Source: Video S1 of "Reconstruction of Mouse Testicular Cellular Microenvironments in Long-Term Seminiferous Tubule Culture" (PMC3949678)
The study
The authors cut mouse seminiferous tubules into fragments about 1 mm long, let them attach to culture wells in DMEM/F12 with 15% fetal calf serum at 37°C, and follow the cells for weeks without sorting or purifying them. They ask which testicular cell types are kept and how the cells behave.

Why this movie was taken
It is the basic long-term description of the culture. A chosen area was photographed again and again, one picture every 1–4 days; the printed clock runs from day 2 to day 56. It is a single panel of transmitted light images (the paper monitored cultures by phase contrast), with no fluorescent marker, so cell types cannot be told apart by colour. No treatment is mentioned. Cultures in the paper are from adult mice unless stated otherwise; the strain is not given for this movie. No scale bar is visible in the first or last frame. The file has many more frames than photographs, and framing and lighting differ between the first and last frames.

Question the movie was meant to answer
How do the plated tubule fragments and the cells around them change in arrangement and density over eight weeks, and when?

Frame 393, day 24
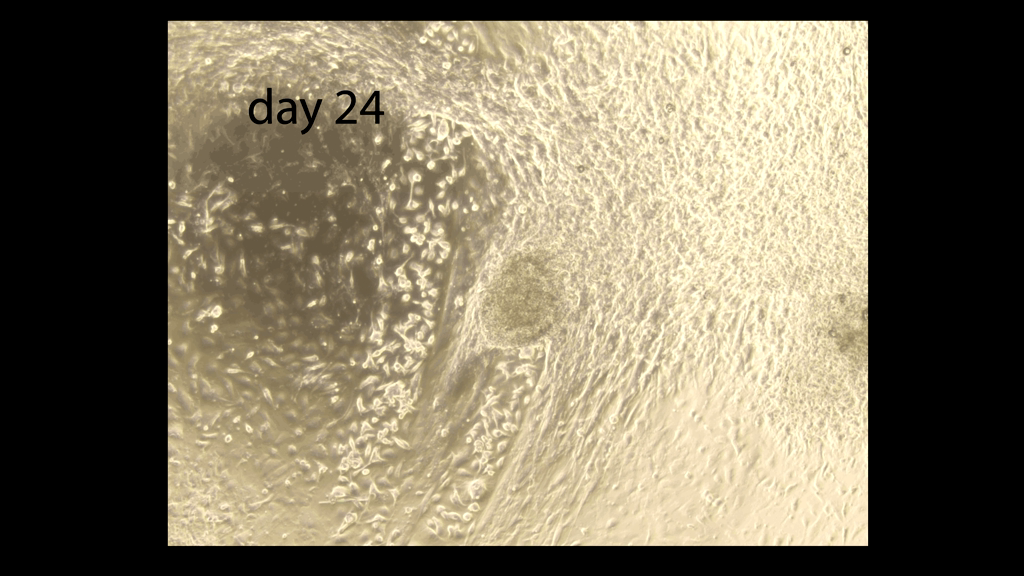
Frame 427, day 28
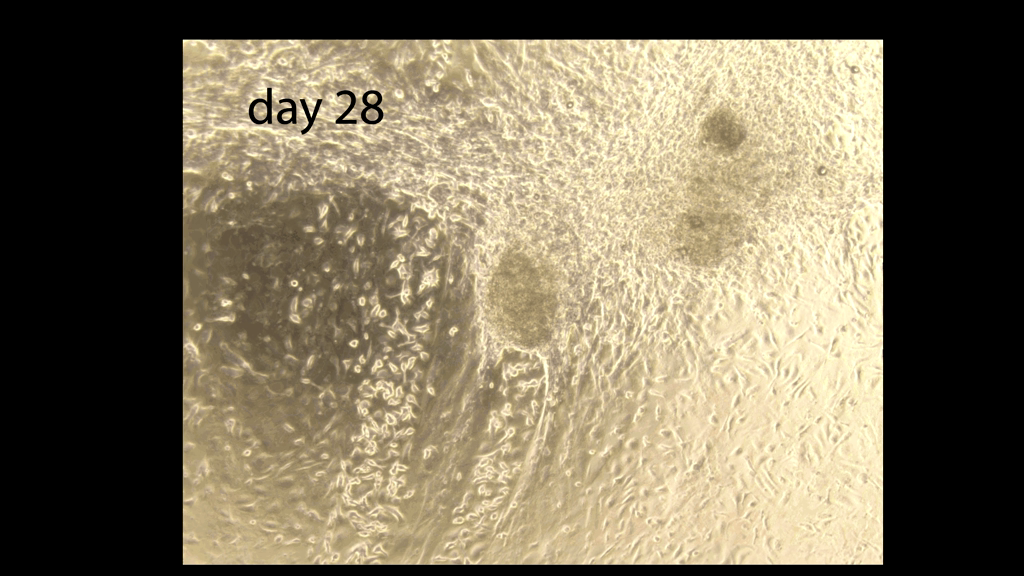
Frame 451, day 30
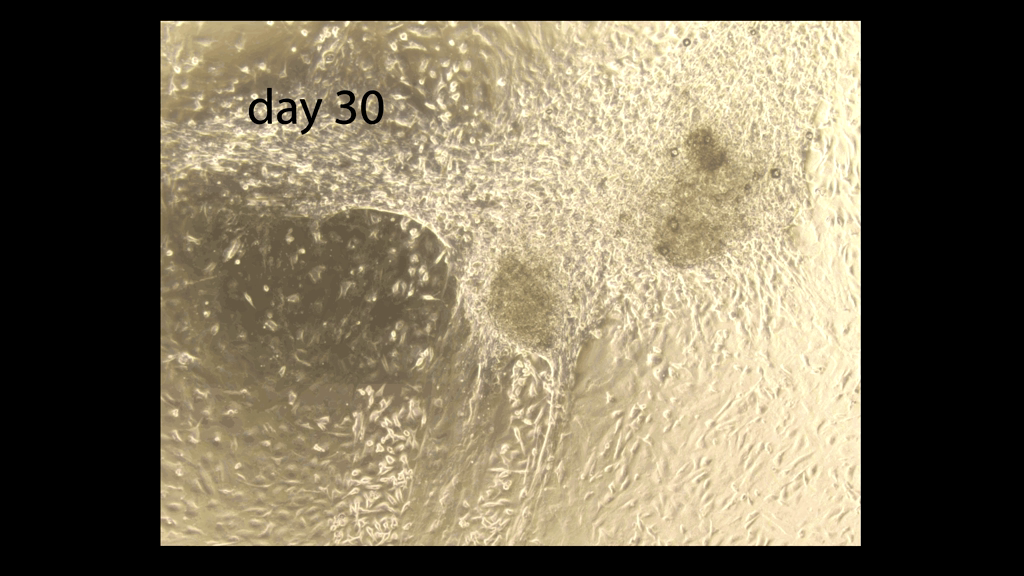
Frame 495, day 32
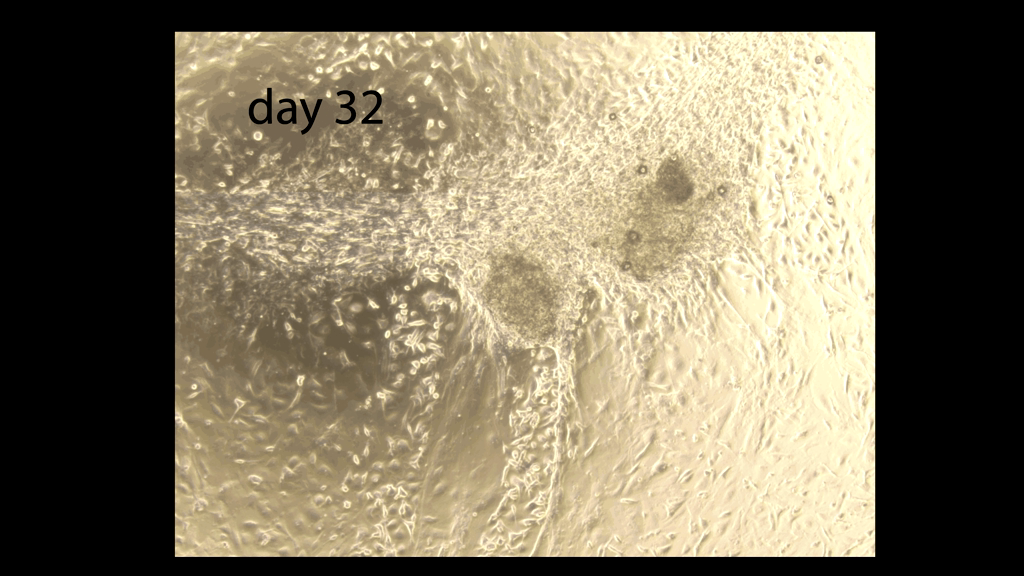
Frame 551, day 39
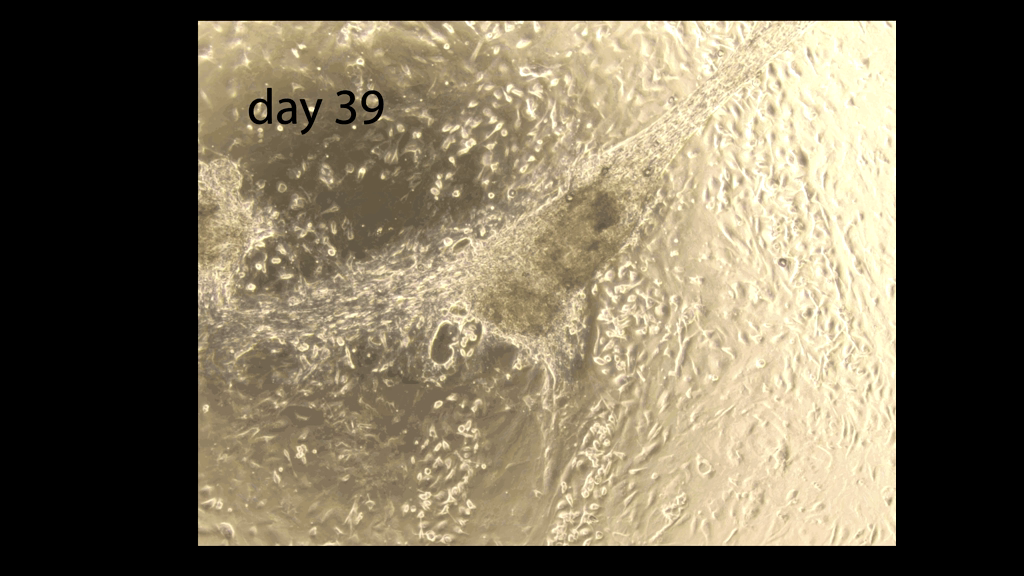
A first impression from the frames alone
A retracting somatic sheet gathers separate aggregates and ends as a corded chain. Seen in frames: two masses approach the fragment from day 24, touch it by day 37, and a third then approaches along a cable. By day 56 narrow cords suspend a chain of aggregates. Established: mouse peritubular myoid cells contract, and contractile cell sheets can compact into cords. Inference: myoid-like actomyosin pulls and cell-cell adhesion binds. This goes beyond plain outgrowth, because it collects tissue that was apart into one tensed structure.

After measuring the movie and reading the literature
Separate testis cell clumps drawn into corded chain
In one field of a mouse testis cell culture, clumps that were apart moved closer over about a month while the cell layer between them tightened into cords; the cause was not tested here, and contraction joining clumps into cords has already been described in rat testis cultures.

What is untested comes first. No force test, inhibitor or cell marker exists for this movie, so the cause cannot be shown here. The one other movie with a scorable pair of aggregates, S3, did not repeat the gathering (0 of 1).

What is seen is solid. The file holds one photograph per date, re-registered each time, so absolute motion means little, but distances between masses inside one photograph are safe, and magnification is constant. In this one field, 3 of 3 added masses came closer, in two independent arrivals. The lower mass closed on the original fragment from 321 to 119 px between days 24 and 35, and the upper one from 333 to 144 px between days 26 and 37. The third closed on the upper one from 318 to 208 px between days 42 and 56. All 19 steps were decreases; 17 exceeded the worst localisation error of 9 px.

Some details need correcting. A mass was already in the lower right corner by days 17-21. Contact with the fragment comes by about day 35. The third mass is bridged, not fused, at the end. The lower left band becomes a thin strand by eye, but the upper right cord barely narrows in its core. Spread cells stay behind on both sides, so part of the tissue compacts, not the whole sheet.

Compaction around a cluster, as distinct from gathering, is visible in 2 of 5 movies opened: S8 over 29 hours (by inspection) and S7 over weeks.

The best reading, about 70%, is that a cohesive contractile layer carries the aggregates together. The source paper supports this from other wells, with smooth-muscle-actin-positive cells at the retreating front and faster clustering with angiotensin II. Myoid origin, tension and adhesion remain inferences. Fibroblasts are present, and crawling towards clusters cannot be separated from pulling in daily stills.

The source prints this very series as Figure 2, shows a long cord bearing clusters in Figure 8, and says cords arise by compaction with an active role for myoid cells. It does not describe or measure clusters approaching one another. A 2013 rat study does describe it: contractions at the edges of cell-free zones reunite clusters, and cords form by combining and stretching them.

The finding is real, but it is an already described behaviour of testicular co-cultures. What is left as new is a set of closing rates from one mouse field. Interest is low.

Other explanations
1. Reframing or stage shift: excluded for relative distances, measured within single photos at constant magnification.
2. Directed crawling or chemoattraction of aggregates or their cells, alone or mainly (about 20%): PMC3610873 reports Sertoli cells actively migrating towards clusters. Daily stills cannot separate this from pulling.
3. Medium flow or loose floating pieces (about 5%): medium was changed every 2-3 days and loose fragments vanish early in S7. Against: one-way approach over 11-14 days and masses joined to tissue. Not excluded for the first appearance of the masses or the corner-to-edge move on days 21-24.
4. Growth of the masses closing the gap: does not explain shorter centre-to-centre distances; at most helps edge contact.
5. Chance: only 2 independent arrivals in one chosen field, and the photographed field was selected by the authors. In S3 the remnant and a second pale patch went from about 130 to 190, then 149, then 245 px between days 6 and 30 (eye-read, patch identity uncertain); the patch is no longer identifiable on day 32. So gathering is not inevitable and its frequency is unknown.

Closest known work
Nearest: PMC3610873 (opened by passages), immature rat Sertoli and peritubular co-culture. Time-lapse shows cell-free zones opening, and contractions at their edges 'generate a re-organization and reunion of Sertoli cell clusters into extended elongate structures'; cords form 'by combining clusters and stretching them'. Same: separate clusters joined into cords, attributed to peritubular contraction. Differs: dissociated 7-day rat cells on PDMS over about a day, not mouse tubule fragments over weeks. Left as new: closing rates for two arrivals in one mouse field.
PMC3949678 (source, opened): compaction, retreating alpha-SMA front, cords bearing clusters; convergence visible in Figure 2 but not stated.
PMC9617469 (opened by passages): condensation of cells on patterned gels by migration then actomyosin contraction, impaired by ROCK inhibitor and incompletely by blebbistatin; general mechanism, different cells.
PMC5708723 (abstract opening only): tubule-like structures from re-aggregated neonatal mouse testis cells.

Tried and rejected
Texture profile across the upper right cord: no clean width before day 42, little core narrowing afterwards, so no thinning rate is claimed. Automatic dense-area measure on S8 failed on a missing frame and was replaced by inspection, so S8 compaction is unmeasured. S3 pair read by eye because the patch is faint; it did not approach. The lower left strand width is by eye only. Searches on spheroid attraction and sheet retraction returned nothing closer than PMC3610873.

